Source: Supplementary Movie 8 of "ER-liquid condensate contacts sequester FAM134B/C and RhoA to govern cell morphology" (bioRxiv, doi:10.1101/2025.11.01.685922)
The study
The authors work with a mouse pancreatic ductal adenocarcinoma (PDAC) cell line. They study receptors for ER-phagy (turnover of the endoplasmic reticulum), FAM134B and FAM134C, and PRKAR1A, a cAMP-binding protein best known as a regulatory subunit of protein kinase A. They test whether these proteins play a part in how cells respond to cAMP.

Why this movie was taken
It is one of a set of scratch wound assays comparing wild-type and knockout cells, with the drug forskolin (which raises cAMP) or DMSO as vehicle. By its number, this one shows Prkar1a knockout cells in 40 µM forskolin; the genotype cannot be checked from the frames. A cell layer was scratched with a pipette tip and kept in low-serum medium (1% FBS). Single panel, phase contrast, 4x objective, no fluorescent markers. The cell-free gap lies between a left and a right cell sheet. Filming began 1 h after treatment; one frame every 30 min, clock 00:00 to 22:30 h. Scale bar 100 µm.

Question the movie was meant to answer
How do the cell sheets and the cells at their edges behave after scratching, in cells lacking PRKAR1A and treated with forskolin?

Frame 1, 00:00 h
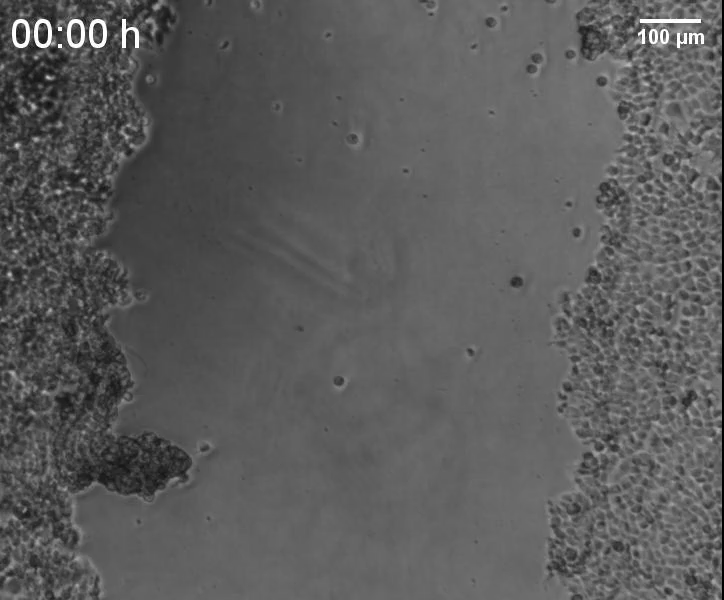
The system is two sheets of mouse pancreatic cancer cells facing a wound about 650-800 µm wide, or 590 µm where a thick clump juts in. In other epithelia, cells freed from neighbours on one side extend Rac- and actin-driven lamellipodia, grip the substrate and pull followers along through cadherin junctions, while proliferation adds cells behind.

Forskolin activates adenylyl cyclase and raises cAMP. PRKAR1A normally holds PKA catalytic subunits inactive until cAMP binds, so its loss raises PKA activity in other tissues (PMC6874117). In human pancreatic cancer lines, cAMP restrains migration through PKA, while EPAC favours it (PMC3898478). The movie therefore probes how the sheets respond to cAMP without this sensor; attributing any effect to PRKAR1A or forskolin needs the wild-type and DMSO movies.

An hour into treatment, the cells have not visibly begun to spread: both margins are ragged, with rounded cells along the right edge and no broad lamellipodia resolvable at 4x. The right sheet is a cobblestone monolayer, whereas the left is denser and probably piled up in places, though uneven illumination and focus may exaggerate this. The clump projecting from the left edge is probably tissue peeled and folded by the pipette tip. Scattered round cells in the gap are probably detached by the scratch.

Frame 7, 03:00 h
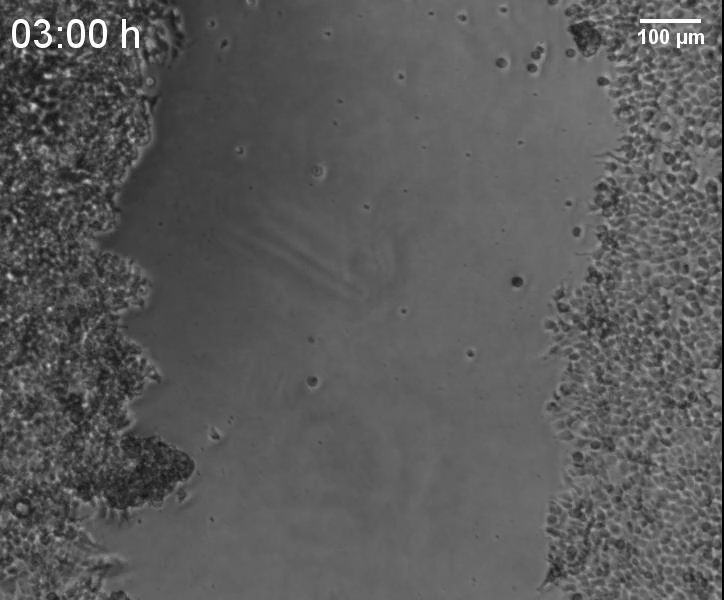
Both sheets have switched from a passive cut edge to active spreading, and the left one is already gaining ground. For roughly the first hour the left margin barely changes. By 03:00 h the lobes in its middle have moved about 25-45 µm into the gap and cells near its lower end 50 µm or more, while the lobe near its upper end has gained only about 10 µm. The right sheet has gained about 5-30 µm, unevenly. The early delay probably covers the time cells need to polarise and build new adhesions.

Edge cells on both sides now send out narrow, pointed processes rather than a broad, even lamellipodial front, so scattered cells are probably starting to lead. In prostate cancer cells, PKA phosphorylates and inhibits RhoA and drives long thin processes (PMC3510439), but this movie alone cannot show that it does so here.

The folded clump is alive: its tip hardly advances, but its lower side spreads and sprouts short spikes by 02:30-03:00 h, suggesting that it is regripping the substrate. Some loose cells in the gap drift while others stay fixed and round. One just ahead of the clump stays in place and turns angular, so it has probably attached and survived the scratch.

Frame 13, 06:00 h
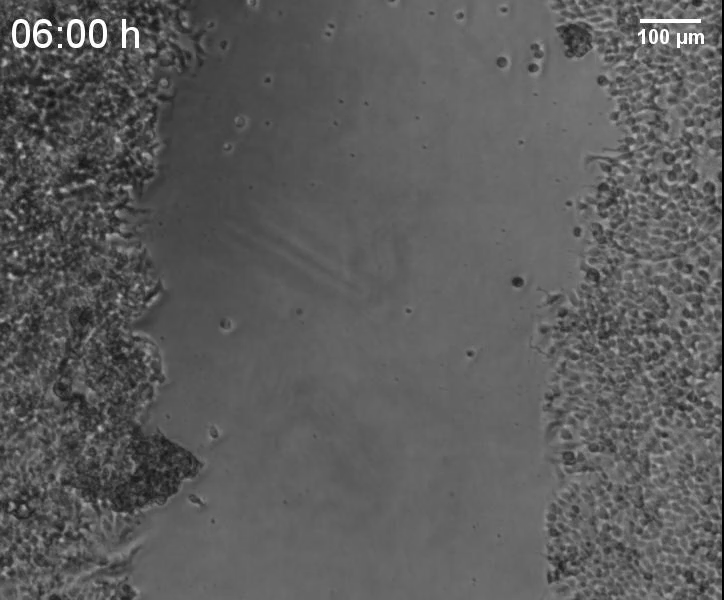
The left sheet now closes its bays faster than it extends its tips. Cells in the deep notch midway along this edge put out a few spikes from about 04:00 h and carry the margin forward roughly 40-60 µm by 06:00 h, and the bay beneath the folded clump fills similarly, while neighbouring lobes gain only about 5-20 µm. In other epithelia, inward-curving edges tend to close by contracting an actin cable rather than by crawling (PMC12527913); these spikes favour crawling here, though cable tension cannot be seen.

The right sheet remains slower and patchy, gaining about 20 µm at most along much of its edge. A few edge cells extend long, thin, sometimes forked processes without their bodies following, so protrusion is probably poorly coupled to traction or held back by neighbours.

The clump's tip becomes pointed but barely advances, consistent with a firmer grip. One rounded cell that clung to its underside comes free and stands on the substrate as a small spindle by about 04:30 h, the first cell to leave it. Two loose cells drift along nearly parallel paths, suggesting that medium flow carries them rather than migration.

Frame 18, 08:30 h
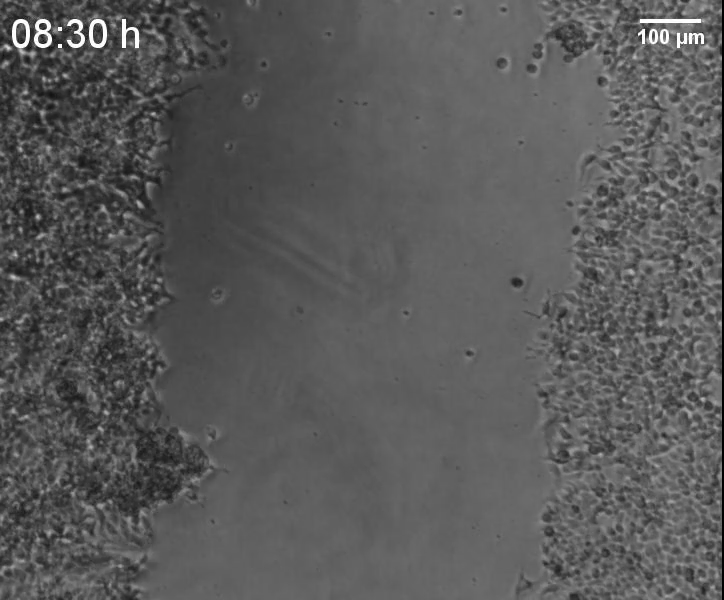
The left sheet is evening out its front: cells keep filling its bays while the lobes ahead of them barely move. The notch midway along this edge gains another 20-35 µm and is nearly level with its neighbours, and the bay just above the folded clump gains about 40 µm, while lobe tips gain about 5-15 µm. The remaining spikes point outward from the filled margin, which again favours crawling, with cells pushed from the dense sheet behind as a possible contributor.

The folded clump is loosening. Its smooth, compact outline breaks into individually visible cells, and by 08:30 h a thin process reaches out from its tip, while its spreading lower side meets again the spindle cell that had left it. Its cells are probably shifting from cell-cell cohesion to substrate adhesion. The small clump on the right edge also becomes less compact.

The right sheet still advances only about 5-15 µm in most places, but a few cells lead: one near its lower end pushes a pointed protrusion roughly 40 µm ahead. Neighbours have not followed, so any leadership is still local. Whether PRKAR1A loss or forskolin causes this slow, spiky migration needs the controls.

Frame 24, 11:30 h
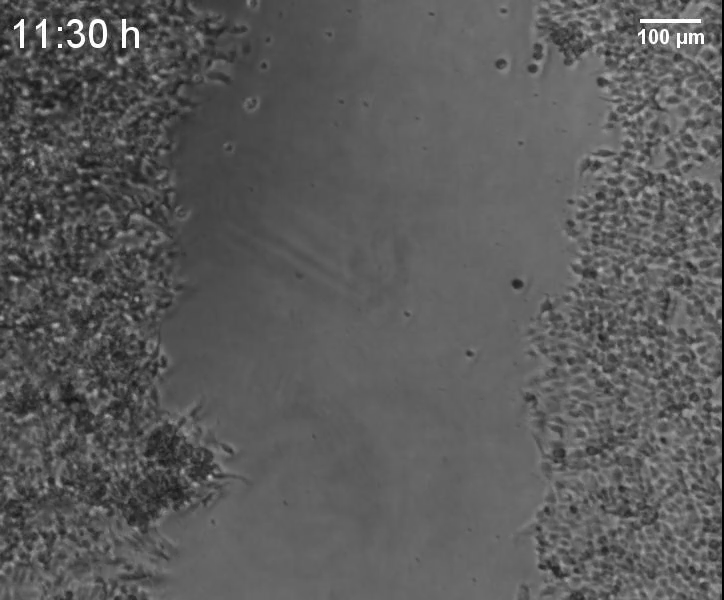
The folded clump is now giving its cells back to the substrate. Spindle-shaped cells fan out from its upper side from about 09:00-09:30 h. The cell just outside it at 11:30 h did not come from it: this is the loose cell that has sat in front of the clump since the start, now elongated and almost touching the emerging cells. The compact core shrinks and starts to split, while the process at its tip lengthens by roughly 35 µm with little body advance. Probably substrate adhesion is now outcompeting cohesion.

The left sheet moves more uniformly, gaining about 20-25 µm along much of its upper half and about 30 µm below the clump, where elongated cells point into the gap. A loose cell drifts up to this margin and touches it by 11:30 h; whether it integrates is unclear.

The right sheet gains about 10-25 µm in its lower half but almost nothing higher up. The forked process midway along it disappears without pulling the edge forward, and the pointed cell near its lower end has not built a finger. Such protrusions probably lack durable traction; most of the wound remains open.

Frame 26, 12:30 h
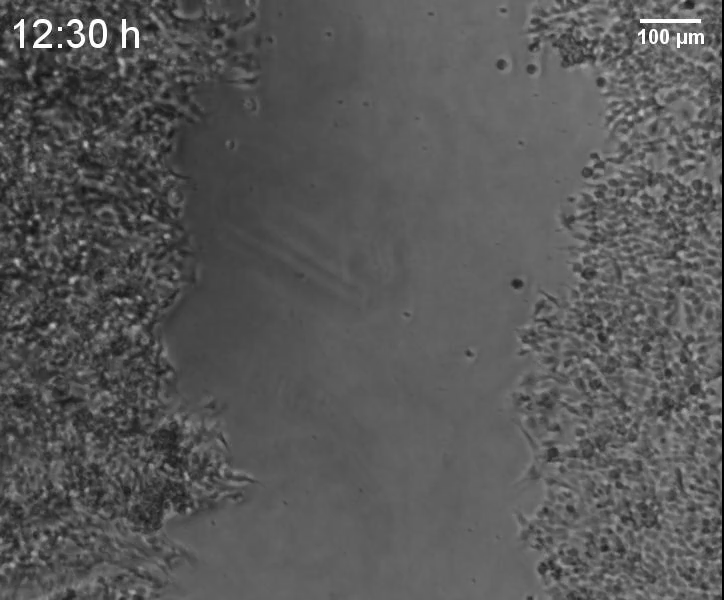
The folded clump is now visibly unfolding into the sheet. Its dark, thick core separates into two remnants with thinner, elongated cells between and ahead of them. The long process at its tip becomes shorter and broader as the cell behind it moves up, while its point, about 20 µm ahead of its 11:30 h position, holds its ground from 12:00 to 12:30 h. That suggests the adhesion at the tip can now bear some load.

Nearly all of this comes in one step between 11:30 and 12:00 h, when cells throughout both sheets rearrange about as much as in two ordinary hours. The matching movies of this series jump at the same clock time, so a pause in recording is more likely than a burst of motility.

The left front is becoming uneven again. A lobe above the clump gains about 25-30 µm, and elongated cells near the upper end gain slightly more, but the bay between the lobe and the clump hardly moves.

The right sheet gains roughly 10-25 µm along much of its lower half, mostly in that same step, so it has not clearly sped up. Its edge cells look more elongated and loosely packed. Higher up, a protruding edge cell is replaced by rounded cells, through retraction or possibly division.

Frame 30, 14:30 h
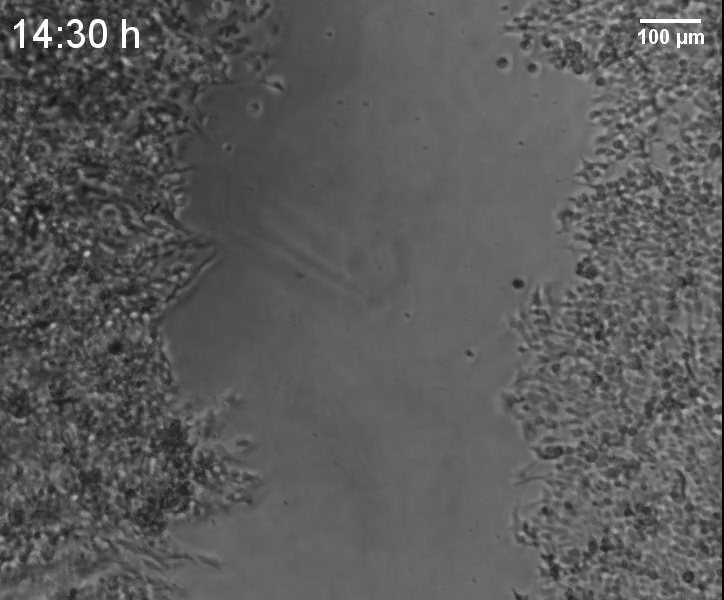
The left sheet is now building a multicellular finger. The lobe above the folded clump gains about 30-40 µm and sharpens to a point, and the cells behind it elongate and line up toward its tip. Because followers are aligning, this is probably collective traction rather than one cell reaching out. The finger's lower flank becomes straight and smooth with cells stretched along it, while the adjoining bay stays put. In other epithelia, such concave edges favour actin cables and purse-string movement over crawling (PMC12527913), which could explain the lack of new leaders there, though tension is not visible here.

Near the upper end, a leading cell moves out about 30-40 µm, trailing a long, thin tether to the sheet, and an elongated cell beneath the clump reaches out about as far. The formerly loose cell beside the clump's upper side moves outward again and stands almost free of it. The clump's tip gains almost nothing, so traction there is weak.

The right sheet creeps forward about 10-20 µm in many places, without forming a comparable finger. High on this edge the rounded cells become a tight cluster of about five small cells at 13:00 h and flatten again by 14:00 h, which looks like division at the front, though regrouping of rounded cells could look the same.

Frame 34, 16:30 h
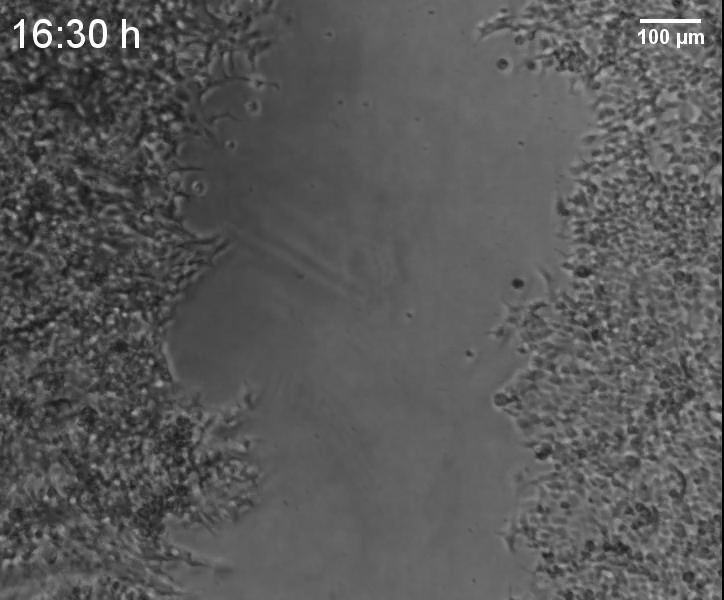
The left sheet's finger keeps going but slows: its tip gains only about 20-25 µm in two hours, and the cells behind it stay elongated and aligned. Its smooth lower flank and the stalled bay now form one continuous concave arc, with the deepest part hardly moving. That fits a tensile edge suppressing leaders, though poor traction there could look the same.

The folded clump is flattening rather than advancing. Its dark core breaks up into thinner cells, which fan out along its lower side and extend its upper corner by about 25 µm, while its tip stays put. The once-loose cell beside it elongates but gains no more ground, and spreading cells from the clump come up around it, so it is probably being taken into the front. The tethered cell near the sheet's upper end also stalls.

The right sheet now sends out small leading groups. Spindly cells gain roughly 50 µm at its upper end and 25-30 µm midway, but the stretch between them moves less. Much of the wound remains 400-650 µm wide.

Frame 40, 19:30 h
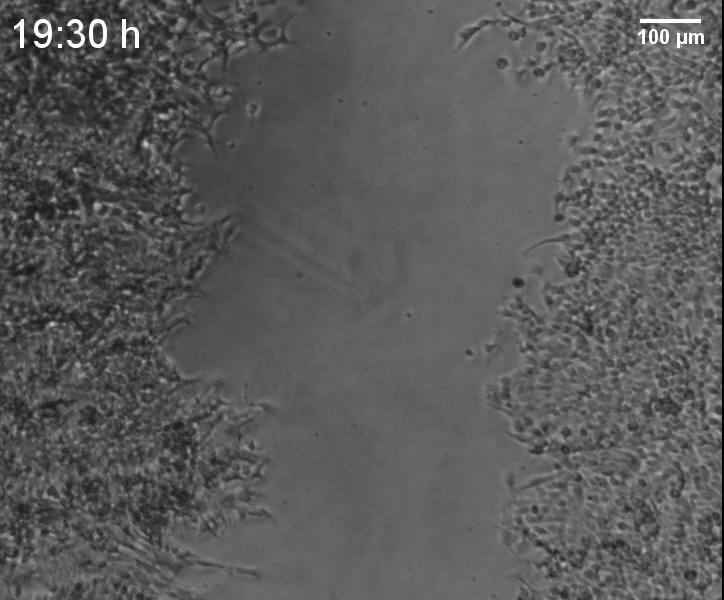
The left sheet's smooth arc is breaking up as its edge cells start to lead again. Spikes appear on the finger's lower flank from about 17:00 h and spread into the upper bay by 18:00 h, and the flank is jagged by 19:30 h. The bay narrows from that side while its deepest point barely moves, so any suppression by edge tension was local and temporary. Meanwhile the finger broadens and its tip gains only about 15 µm, probably because traction is now shared among more cells.

The former clump has become a front with several pointed leaders, gaining about 10-30 µm. Near the sheet's ends, elongated cells reach about 40-50 µm farther, but the upper tethered process is gone, probably retracted.

In the right sheet, a spindly group at the upper end advances about 35 µm, one cell midway nearly separates, and another extends a long, thin process. Most of the edge gains less than about 15 µm, so leaders still outrun their followers.

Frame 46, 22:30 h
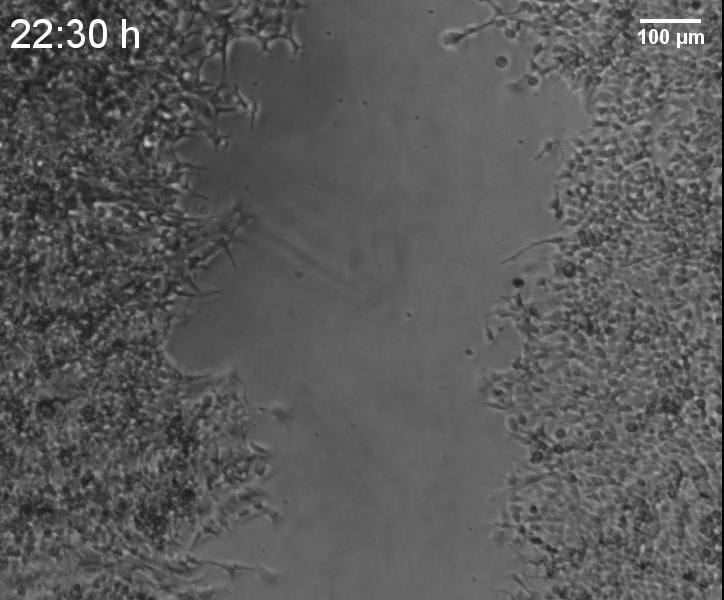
The two sheets end the movie with the wound open because leader cells keep probing ahead while most followers hardly move. On the left finger's lower flank, several cells lengthen into pointed leaders, the longest reaching roughly 20-30 µm farther with a broadening base, while the finger's tip gains only about 15-20 µm. The deepest part of the bay below it stays smooth and still, so renewed crawling has not spread there. Leaders from the former clump gain about 10-15 µm, and a long cell near the sheet's lower end reaches about 30 µm farther.

In the right sheet, one edge cell's thin process extends about 35-40 µm without its body following. The leading cell at the upper end spreads a fan-shaped front by 21:00 h, then rounds up on a long tether by 22:30 h, probably from weakened adhesion or approaching division.

Gap width now ranges from about 220 to 590 µm, and the wound has lost about 36% of its starting area, more of it to the left sheet. In the matching single-field movies, wild-type cells close about 27% with forskolin and 40% with DMSO. These knockout sheets therefore look less restrained than forskolin-treated wild-type sheets, although one field each cannot establish it.

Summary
Two mouse pancreatic cancer cell sheets close a scratch mainly by crawling, with edge cells gripping the substrate and neighbours following unevenly. At 00:00 h the margins are ragged and the gap is about 650-800 µm wide, less at a folded clump. Edge cells send out narrow processes by 03:00 h, and by 06:00 h the left sheet is filling its bays while the right advances less. From about 09:00 to 16:30 h, the clump on the left edge releases elongated cells, flattens and becomes part of the front, taking in a loose cell beside it. By 14:30 h, aligned cells build a multicellular finger above it, beside a smooth, stalled bay. From 17:00 h new leaders roughen the finger's flank, but the deepest bay stays still. The right sheet sends out only small groups and isolated processes. At 22:30 h the wound is still about 220-590 µm wide. Edge cells look spindlier and less cohesive than at the start, probably because adhesion to neighbours has weakened. One cluster on the right edge may have divided; proliferation was not measured. Both sheets jump by about two hours' worth of change between 11:30 and 12:00 h, as do the companion movies, so recording probably paused and true elapsed time is probably longer than the clock.

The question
The movie answers this partly. The sheets survive and migrate but close only about 36% of the wound area, the left advancing about 80-310 µm (mean 165) and the right about 40-150 µm (mean 95). Compare 00:00, 12:30 and 22:30 h. Edge cells progress from scattered spikes (06:00 h) to a finger and spindly groups (16:30 h), then to long processes and nearly separated leaders (22:30 h). In the companion movies, wild-type cells close about 40% with DMSO and 27% with forskolin, and FAM134B/C knockout cells about 45% with forskolin. This pattern would fit PRKAR1A and FAM134B/C helping forskolin to slow closure. It rests on one field each, and no DMSO movie of the knockout was seen, so faster basal migration is not excluded. Spindly, long-process edges also appear in forskolin-treated wild-type cells, so they are not special to PRKAR1A loss. Replicate wounds, a knockout DMSO control and confirmation of the genotype are needed.

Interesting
1. Edge cells often extend long, thin processes without their bodies following, as on the right at 06:00 and 22:30 h. In human pancreatic cancer lines, cAMP acting through PKA stops ruffling and focal adhesion turnover (PMC3898478); in prostate cancer cells PKA inhibits RhoA and drives such processes (PMC3510439). Either could apply here. I am confident of the shapes but not of the cause. Yet if losing PRKAR1A only raised PKA activity, these sheets should be slower than forskolin-treated wild-type, and they are not. Test with PKA or EPAC inhibitors, PKA and RhoA sensors and traction force microscopy.

2. A smooth concave edge forms beside the finger (14:30-16:30 h), and its deepest part remains still at 22:30 h even as leaders reappear on its flank. A tensile actin cable may suppress leaders locally; poor substrate or a damaged coating could look similar. Smooth arcs also border the left sheet of DMSO-treated wild-type cells, so the arc needs neither forskolin nor PRKAR1A loss. Moderate confidence. Test with actin and phospho-myosin staining, laser cutting of the edge, and repeat wounds on uniform coating.

3. The denser left sheet outpaces the right in the same medium, whereas the right leads in both wild-type movies. Crowding, proliferation or uneven scratch damage could explain this. Test by seeding matched densities and blocking division. This matters because such side-to-side differences, as large as those between conditions, could mask genotype effects.

